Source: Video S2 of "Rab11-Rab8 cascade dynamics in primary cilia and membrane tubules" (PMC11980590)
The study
The authors use live and super-resolution fluorescence imaging to follow Rab11, Rab8 and Rabin8, the exchange factor that activates Rab8, on membranes of cultured human cells and zebrafish embryos. Earlier work placed Rab8 on long tubular membranes (over 5 µm).

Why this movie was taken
It looks at Rab proteins in a live hTERT-RPE1 cell stably expressing GFP-Rab11a (green) and doxycycline-inducible tRFP-Rab8a (magenta). The cell is most likely treated with cytochalasin D, an actin-depolymerising drug already known to promote Rab8 on tubules; the file's caption does not state the treatment. By the methods, live cells were imaged on an Elyra 7 (SIM2 reconstruction), single plane, both channels simultaneously. Left: whole-cell view with a boxed region. Then the enlarged box: magenta, green, merge (overlap appears white). A white arrowhead is drawn on the merge. Printed clock: 0 to 40 s, about 0.1 s per distinct frame. Scale bar length not given.

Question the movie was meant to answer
Where are Rab8a and Rab11a relative to each other in this cell, on what shapes of structure, and how do these change over time?

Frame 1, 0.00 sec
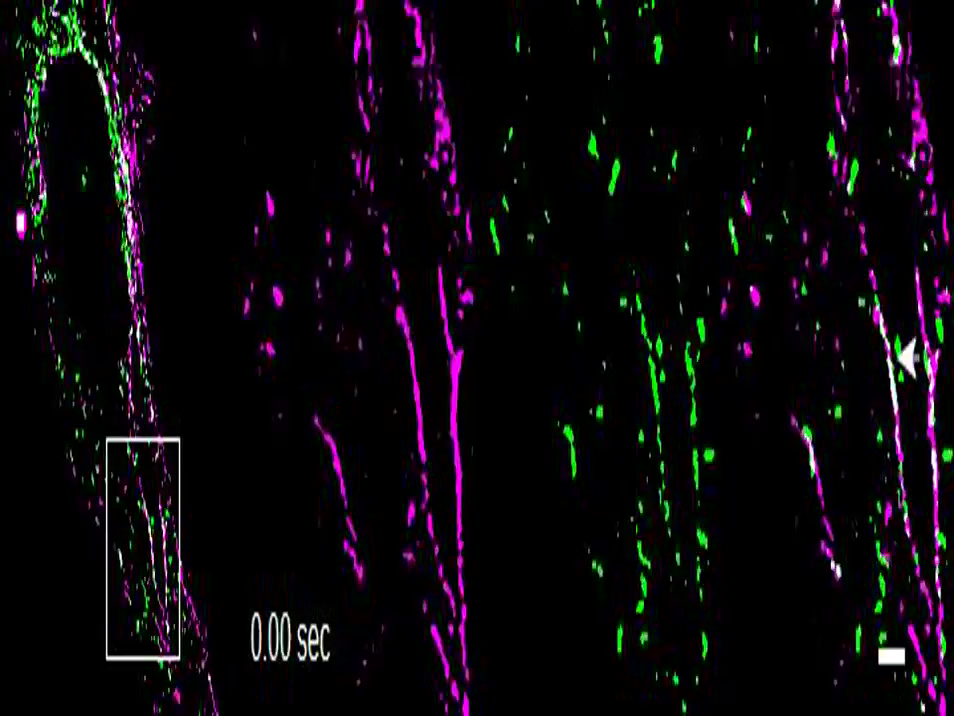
Rab11a and Rab8a are small GTPases that bind membranes when GTP-loaded. In earlier work, Rab11a marks recycling endosomes and recruits Rabin8, which activates Rab8a; Rab8a then supports outward membrane traffic and can occupy long tubules, probably extended along microtubules. Losing actin filaments is known to favour such tubules, perhaps by removing the forces that cut or constrain them, and this cell is most likely so treated. The experiment asks whether the two Rabs occupy the same membrane, and whether that arrangement lasts.

At the start, both Rabs crowd around a dark oval, probably the nucleus, and extend into a tapering part of the cell. There, Rab8a already coats long, thin, nearly parallel tubules running along the cell's long axis, one of them forked. Rab11a is patchier: many separate puncta and short rods lack Rab8a, but it also forms broken lines along the Rab8a tubules. The two overlap strongly beside the arrowhead and on part of a shorter tubule, while other stretches carry mainly Rab8a. So Rab11a appears to occupy segments of Rab8a tubules, although one frame cannot distinguish a shared membrane from Rab11a vesicles lying closely alongside. Rabin8 is not labelled, so activation itself is not visible.

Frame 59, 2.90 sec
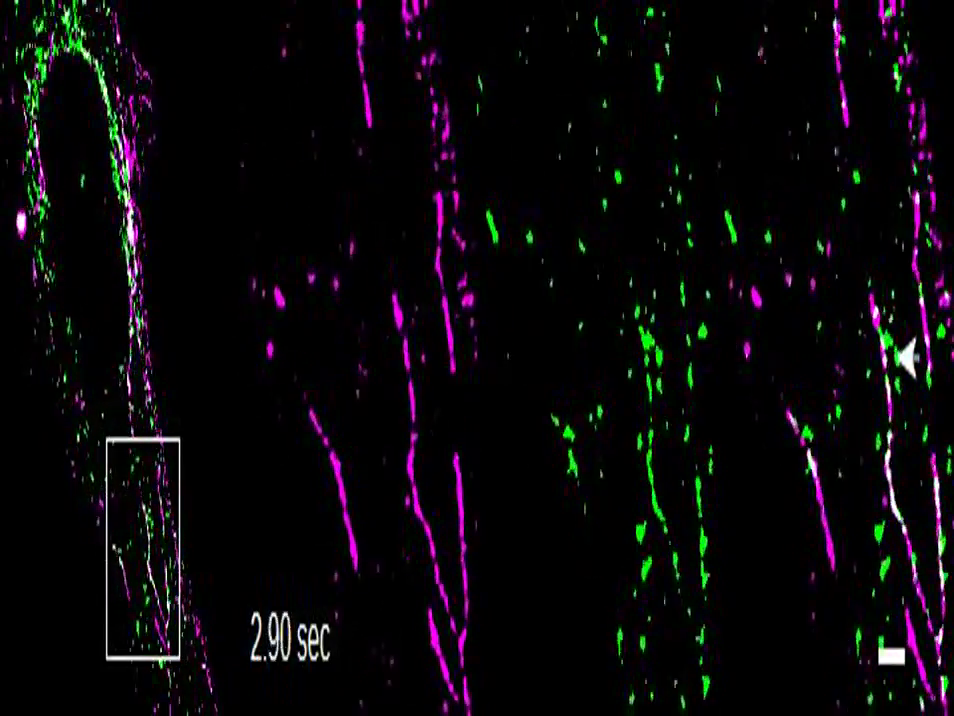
Rab11a and Rab8a appear to share one tubular membrane. The tubule beside the arrowhead starts to bend at about 2 s, and both Rabs follow the same kink. Independent vesicles lying alongside would be less likely to bend with it, so this strengthens the shared-membrane reading without proving it. The bend probably reflects motor forces or slack in the tubule or its microtubule track.

At the nucleus-facing part of this tubule, Rab11a structures that began as separate puncta and rods draw up against it. They form a Y-shaped junction by about 1.4 s, then a more irregular cluster. This could be docking, fusion or budding; transfer of membrane is not resolved.

The neighbouring Rab8a tubule first lengthens toward the nucleus and loses the second arm of its fork. A gap opens in it at about 1.4 s and stays narrow until about 2.6 s, when the piece farther from the nucleus starts to shorten. Fission followed by retraction would explain this; a stretch leaving the single focal plane is also possible. The nucleus-facing piece carries little Rab11a, whereas the other piece carries much more.

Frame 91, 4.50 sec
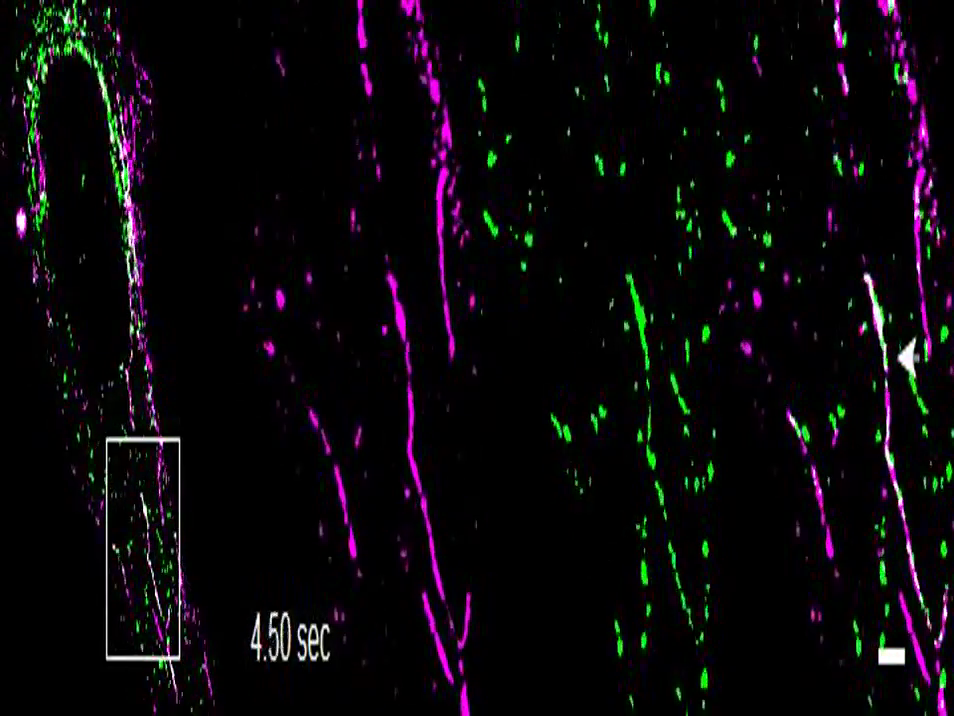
Rab11a-bearing membrane appears to join the Rab8a tubule beside the arrowhead. The Rab11a cluster at its nucleus-facing part still has a side branch at 3.2 s, but draws in by 3.4 s and becomes a smooth, tapered segment over Rab8a by about 4.0 s. By 4.5 s Rab11a also reaches the tip, which had been mainly Rab8a. Fusion followed by spreading along a shared membrane fits this sequence best; close docking, or Rab11a recruitment from the cytosol, remains possible. Both Rabs also follow the tubule as its kink largely straightens, consistent with regained tension.

Not all the Rab11a ends up there: a Rab11a rod lacking Rab8a lies just beyond the tubule from about 4.0 s, perhaps a detached piece of the cluster.

In the neighbouring tubule, the piece farther from the nucleus shortens abruptly early in the interval, while its counterpart changes little and Rab11a there breaks into puncta. This favours fission and retraction, though loss of focus is not excluded.

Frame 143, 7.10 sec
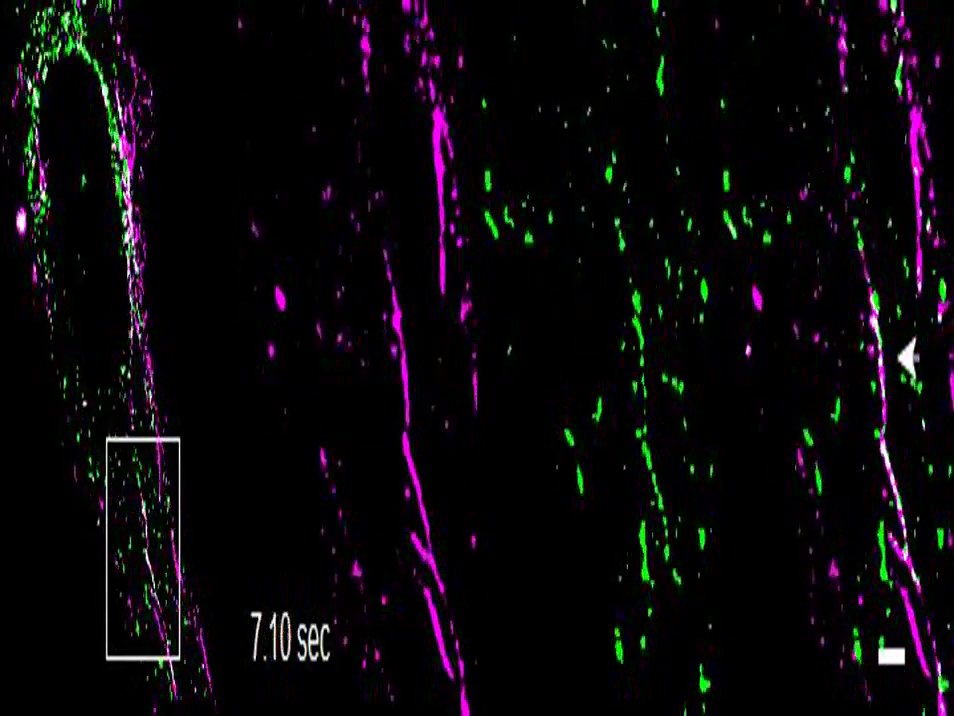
Rab11a turns over along the shared tubule faster than Rab8a does. Rab8a stays nearly continuous beside the arrowhead, while the smooth Rab11a segment at its nucleus-facing end breaks into beads by about 5.8 s. A Rab11a rod then lies just ahead of the tip at 6.1–6.2 s, is drawn out into a line reaching the tubule at 6.3 s, and has split by 6.6 s: one part covers the tubule's end, while the other stays ahead, toward the nucleus. A thin Rab8a thread reaches between them, and by 7.1 s Rab11a is beaded again. Partial delivery from a carrier on the same track fits this, as does a Rab11a domain pinching in two; fusion is not resolved.

Elsewhere the tubules are less stable. The shorter tubule farthest from the arrowhead loses its Rab8a line by about 5.4 s, leaving puncta and Rab11a rods with little Rab8a, as fragmentation, Rab8a loss or a focus shift would produce. The neighbouring tubule's far piece retracts fully: its last remnant, a Rab8a hook at the fork, is gone by about 5.8 s. Its end moves within the plane all the way, which favours retraction over focus drift. The nucleus-facing piece shortens gradually. A short Rab8a side branch is evident by 7.1 s.

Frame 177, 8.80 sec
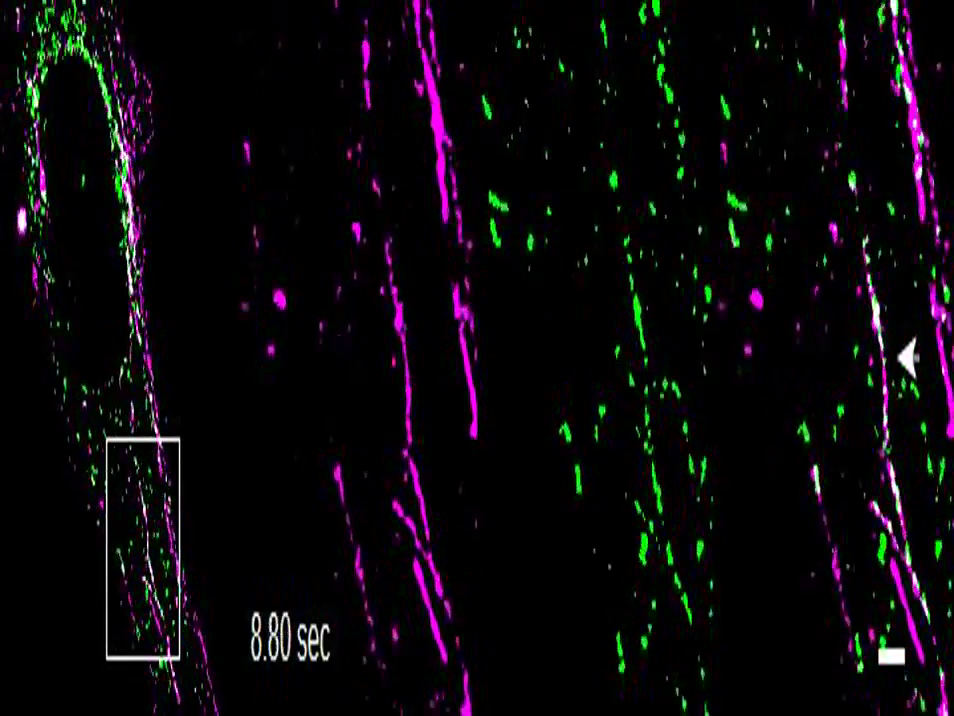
Rab8a reassembles along the short tubule path that had broken into puncta, and part of it meets an existing Rab11a rod. The rod barely moves, but Rab8a beside it coincides with it by about 7.6 s, and a thin Rab8a line extends beyond the rod by 8.8 s. Rab8a recruitment to Rab11a membrane, as a Rab11a–Rabin8–Rab8a cascade would predict, fits this; so does a Rab8a tubule sliding onto the rod or returning to focus. The line's return weakens permanent fragmentation as the explanation for its loss.

The tubule beside the arrowhead persists, with Rab8a nearly continuous while Rab11a shifts between smooth stretches and beads. Its side branch lengthens toward the nucleus and touches a Rab11a body that already lay there, so part of its Rab11a is met rather than made on the branch. Beside the stem, a thick Rab8a rod with almost no Rab11a begins to slide toward the nucleus, its two ends moving together.

On the arrowhead's other side, the Rab8a tubule keeps shortening toward the nucleus as a separate parallel Rab8a segment strengthens, by growth or refocusing. Rab11a beads now line the retracting tubule, so it is no longer mainly Rab8a.

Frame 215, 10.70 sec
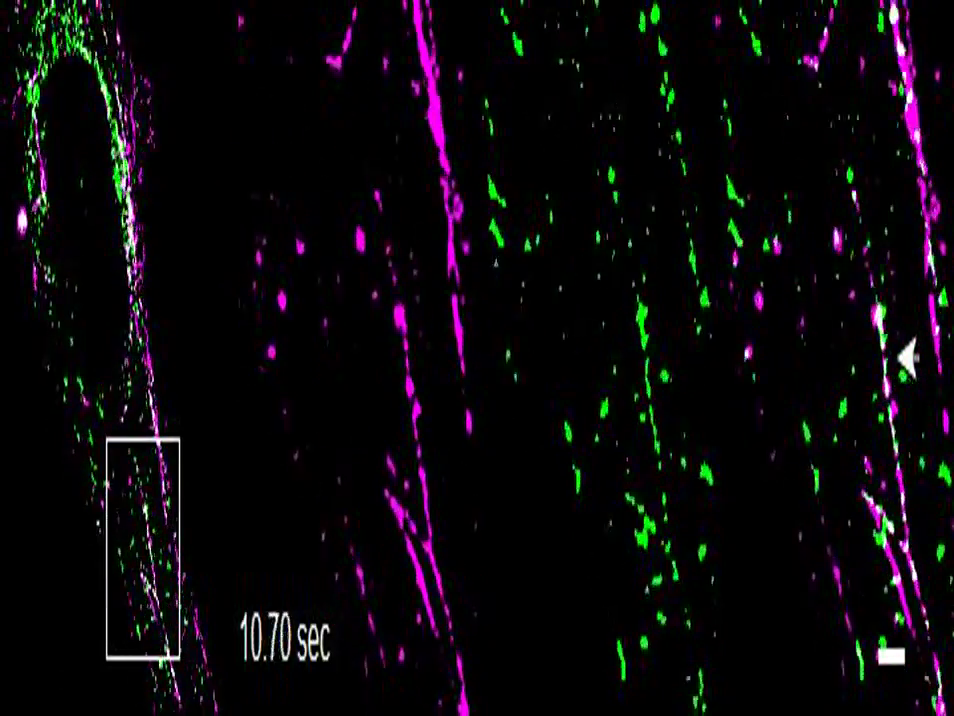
Rab8a moves as a whole rod: the thick segment beside the stem, almost free of Rab11a, keeps a near-constant length while both ends shift toward the nucleus, and by 10.4–10.7 s its leading end reaches the side branch. Transport of a formed tubule, probably by a motor, fits this better than growth at one end.

Rab11a and Rab8a redistribute together along the tubule beside the arrowhead, again consistent with one shared membrane. Its residual kink straightens early in the interval, and by 9.8–10.0 s both Rabs fill a bulb-shaped swelling at the nucleus-facing part, tapering into a thin line that Rab11a covers almost continuously. By 10.7 s Rab11a in the swelling has broken into angular patches while Rab8a stays on the tubule. Membrane drawn into the swelling would explain this, as would gathering of the Rabs into a domain.

On the short tubule, the Rab11a rod persists but loses its Rab8a overlap by about 10.4 s, so it does not simply mature into a Rab8a tubule. The side branch keeps its Rab8a, and Rab11a there becomes branched, then patchy. On the arrowhead's other side, the distal Rab8a segment shortens and leaves a punctum beyond its tip, probably by fission.

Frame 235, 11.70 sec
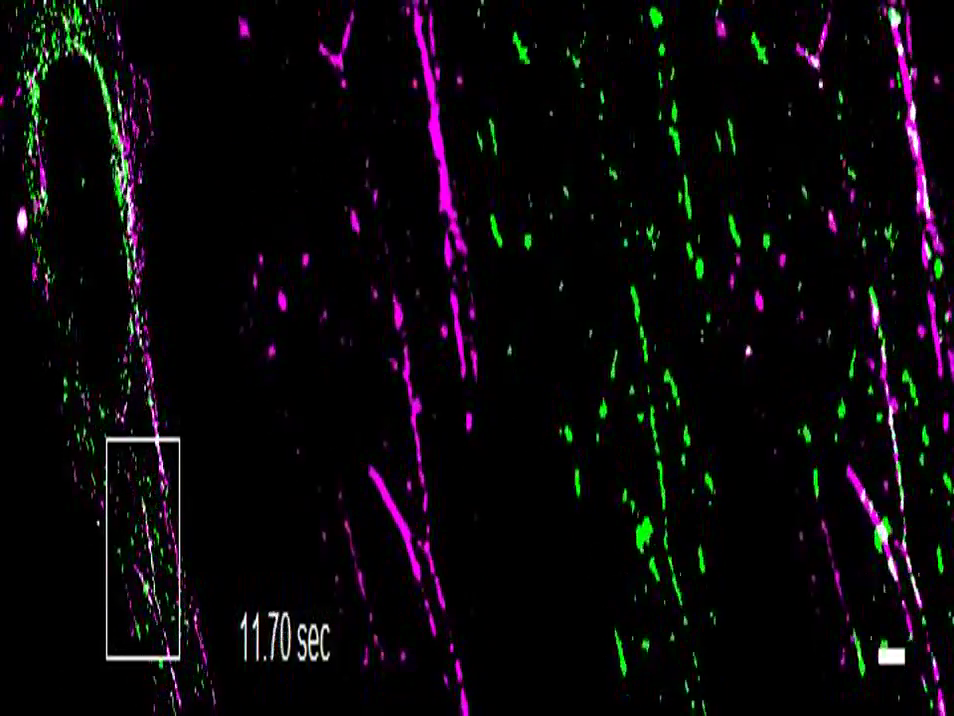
A sliding Rab8a rod meets the side branch and lines up with it end to end. The thick rod's leading end lies just behind the branch's tip piece at about 10.9–11.0 s, and by 11.5 s the two form one nearly straight Rab8a tubule that reaches farther toward the nucleus. The rod's trailing end draws up after it, so the material is being carried, probably under motor pull, rather than only growing. The branch's older strand to the arrowhead-marked tubule remains as a thin link, so the base now has two strands. Fusion of the two tubules would explain this, but overlap or alignment cannot be excluded.

At the meeting point, Rab11a gathers from branched patches into a compact body by about 11.1 s and stays there to 11.7 s while Rab8a moves past. It could be a membrane domain held at a junction or a docked endosome.

On the arrowhead-marked tubule, the angular Rab11a swelling slims into a tapered segment, and Rab11a slightly outreaches Rab8a at the nucleus-facing tip by 11.7 s. The swelling was therefore short-lived, consistent with its contents being drawn into the tubule, although loss of Rab11a is also possible. Rab8a again remains the steadier coat.

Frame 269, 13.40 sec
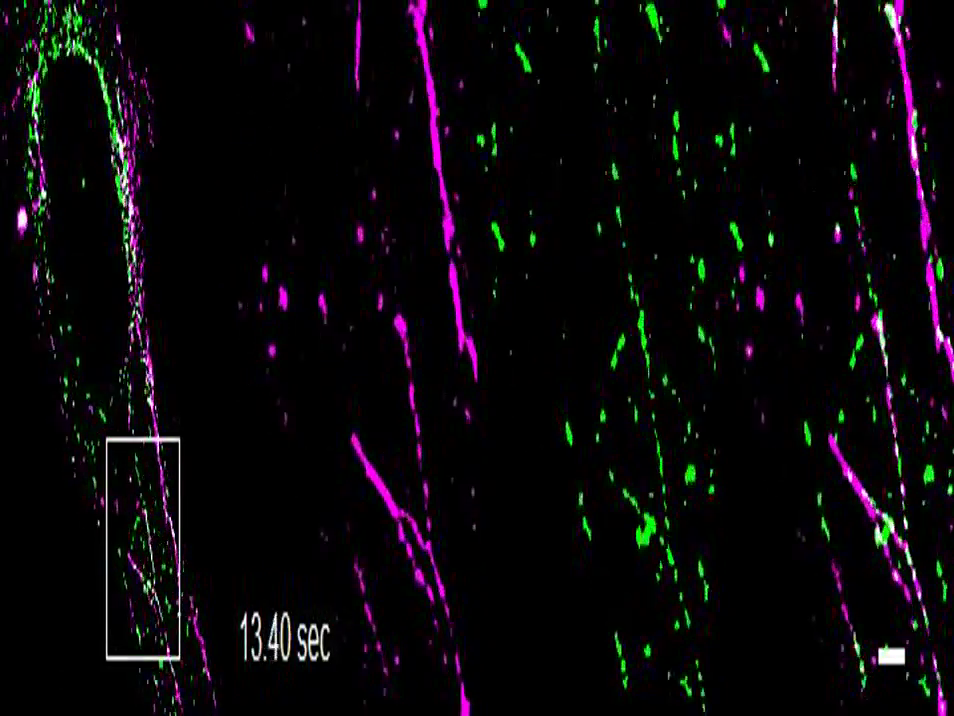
The Rab8a side branch advances toward the nucleus while the compact Rab11a body stays almost in place, so the coated membrane probably slides or extends past it. The branch's smooth Rab8a rod shifts at both ends, leaving a thinner forked base with one strand reaching the arrowhead-marked tubule by 13.4 s. This supports the earlier sliding reading and makes the Rab11a body more likely a tethered endosome or stationary junction than a domain carried with the membrane. A thin Rab11a arm extends from it along the branch from about 12.0 s, consistent with partial membrane sharing.

Beyond the arrowhead-marked tubule's nucleus-facing end, Rab11a beads line up ahead of Rab8a. Farther along roughly the same path, a small Rab8a fork gives way to a straight thread by about 12.6 s. Both probably follow a common track, though Rab8a does not bridge the interval.

The neighbouring Rab8a tubule regains near-continuity and now appears joined to its parallel strand, by reconnection or alignment.

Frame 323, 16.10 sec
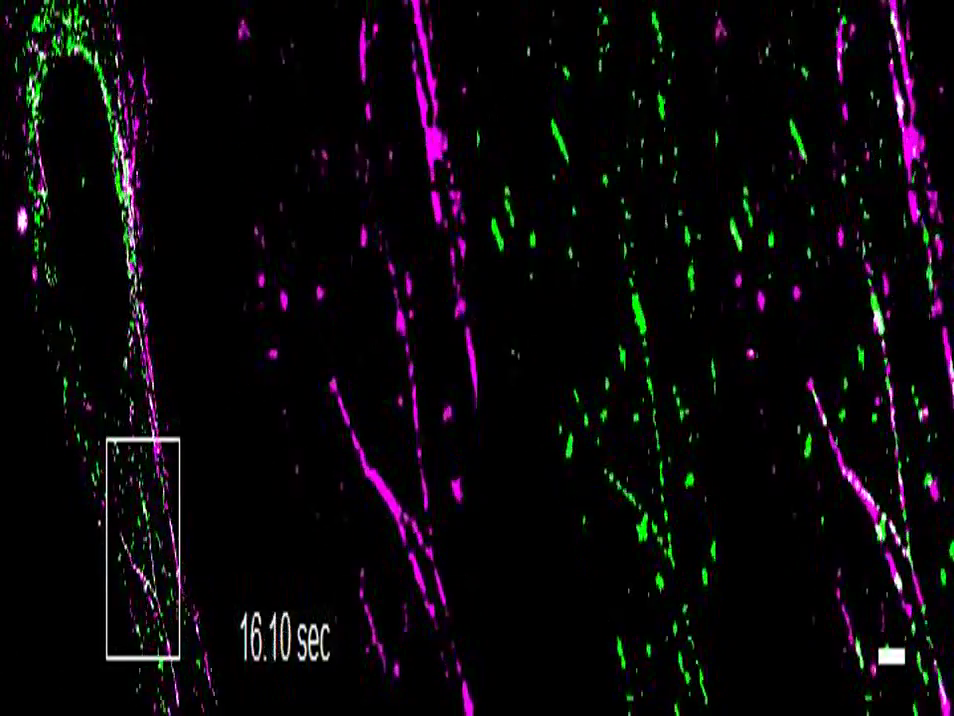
The Rab8a side branch stops sliding and then extends toward the nucleus in a burst. Its tip creeps until about 14.0 s and holds until about 14.9 s, while its end thickens; a thin Rab8a line then advances from it as the thicker stretch behind stays nearly in place. This favours tip extension in this phase, probably by a motor or growing microtubule. The compact Rab11a body again stays put near the forked base, while Rab11a beads now line the branch, so overlap there increases. Delivery or recruitment of Rab11a could explain this.

At the arrowhead-marked tubule, a neighbouring Rab11a rod bends toward the nucleus-facing end and appears to touch it at 14.8 s, then is separate and compact by 15.2 s. The contact is brief, consistent with docking or partial exchange rather than complete fusion. Rab11a at that end then consolidates over Rab8a by 16.1 s.

The neighbouring Rab8a tubule breaks up again from about 14.8 s. Two strands and a swelling appear on its nucleus-facing piece, so its earlier continuity was transient or mere alignment; fission and focus drift both remain possible.

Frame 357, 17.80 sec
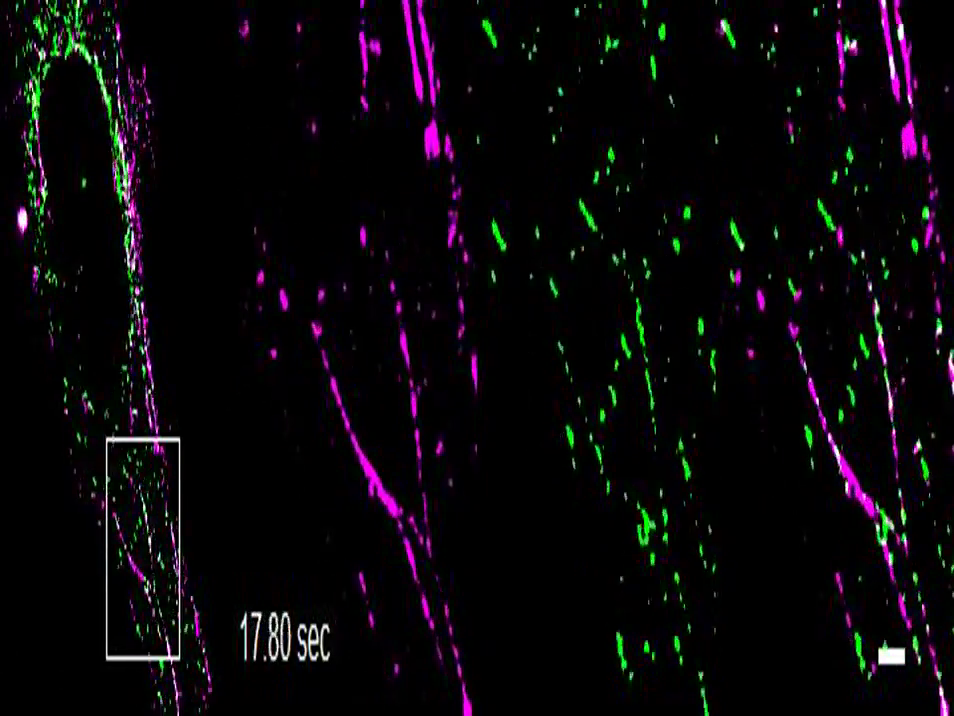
Rab8a keeps extending the side branch toward the nucleus: its tip advances quickly until about 16.4 s, then more slowly. The thicker stretch behind stays nearly in place, as tip extension would predict. Rab11a covers roughly half of the branch as beads until about 17.3 s and only about a third by 17.8 s, leaving much of the thicker Rab8a stretch with little Rab11a. Rab11a may be carried tipward or exchanging with the cytosol. Its compact body remains at the forked base, supporting a tethered endosome or junction.

Two separate Rab11a rods without Rab8a travel steadily the opposite way, away from the nucleus; one of them passes close beside a third rod that hardly moves. This suggests independent motor-driven transport of Rab11a carriers, probably on microtubules.

On the arrowhead-marked tubule, the nucleus-facing swelling carrying both Rabs slims into a shared thin line by 17.8 s, repeating its earlier behaviour. On the neighbouring Rab8a tubule, the two strands separate clearly and the gap beyond the swelling widens, by retraction or focus drift.

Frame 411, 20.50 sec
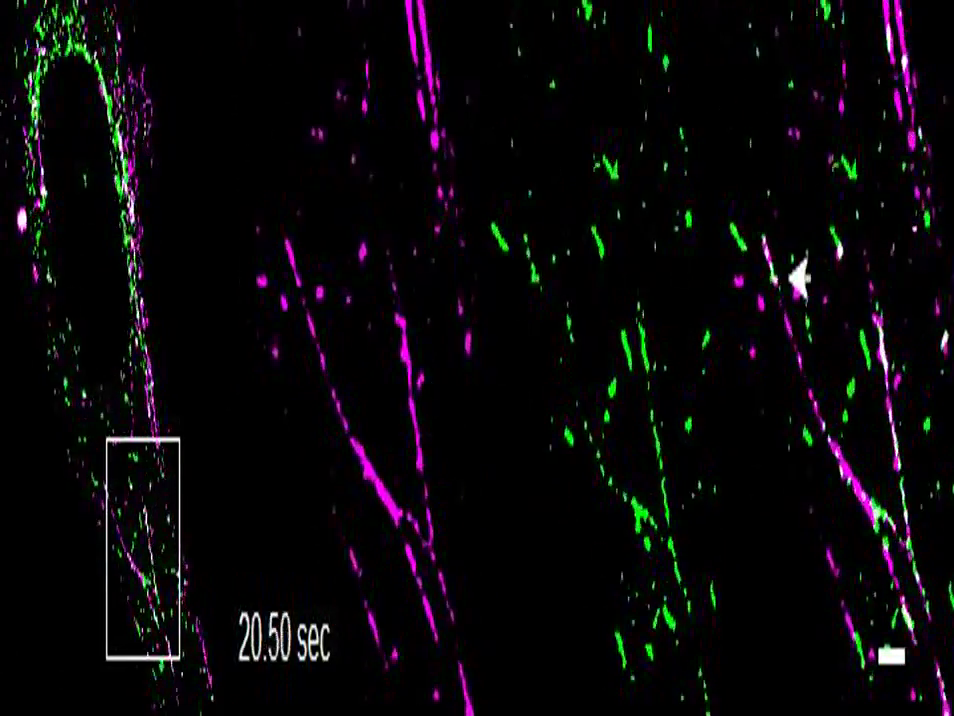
Rab8a extends the side branch toward the nucleus in another burst: its tip hardly moves until about 18.7 s, creeps until 19.6 s, then jumps ahead by 20.0 s and slows. The thicker stretch behind shifts little, again supporting tip extension by a motor or growing microtubule. Rab11a appears at the tip by about 19.6 s and overlaps Rab8a just behind it afterwards, where the arrowhead now points. Rab11a could help drive extension, or simply be carried along. Another Rab11a piece, just ahead of the tip at 18.2 s, passes alongside away from the nucleus, so not every contact incorporates.

Rab11a's compact body stays at the forked base, where a Rab8a strand now more clearly links the branch to the originally marked tubule. Rab11a becomes nearly continuous over Rab8a there, while a closely parallel Rab11a rod remains separate.

The Rab11a rod that was travelling away from the nucleus meets a Rab8a punctum at about 18.2 s and still overlaps it at one end, consistent with docking. The neighbouring tubule's Rab8a swelling slims to a bead.

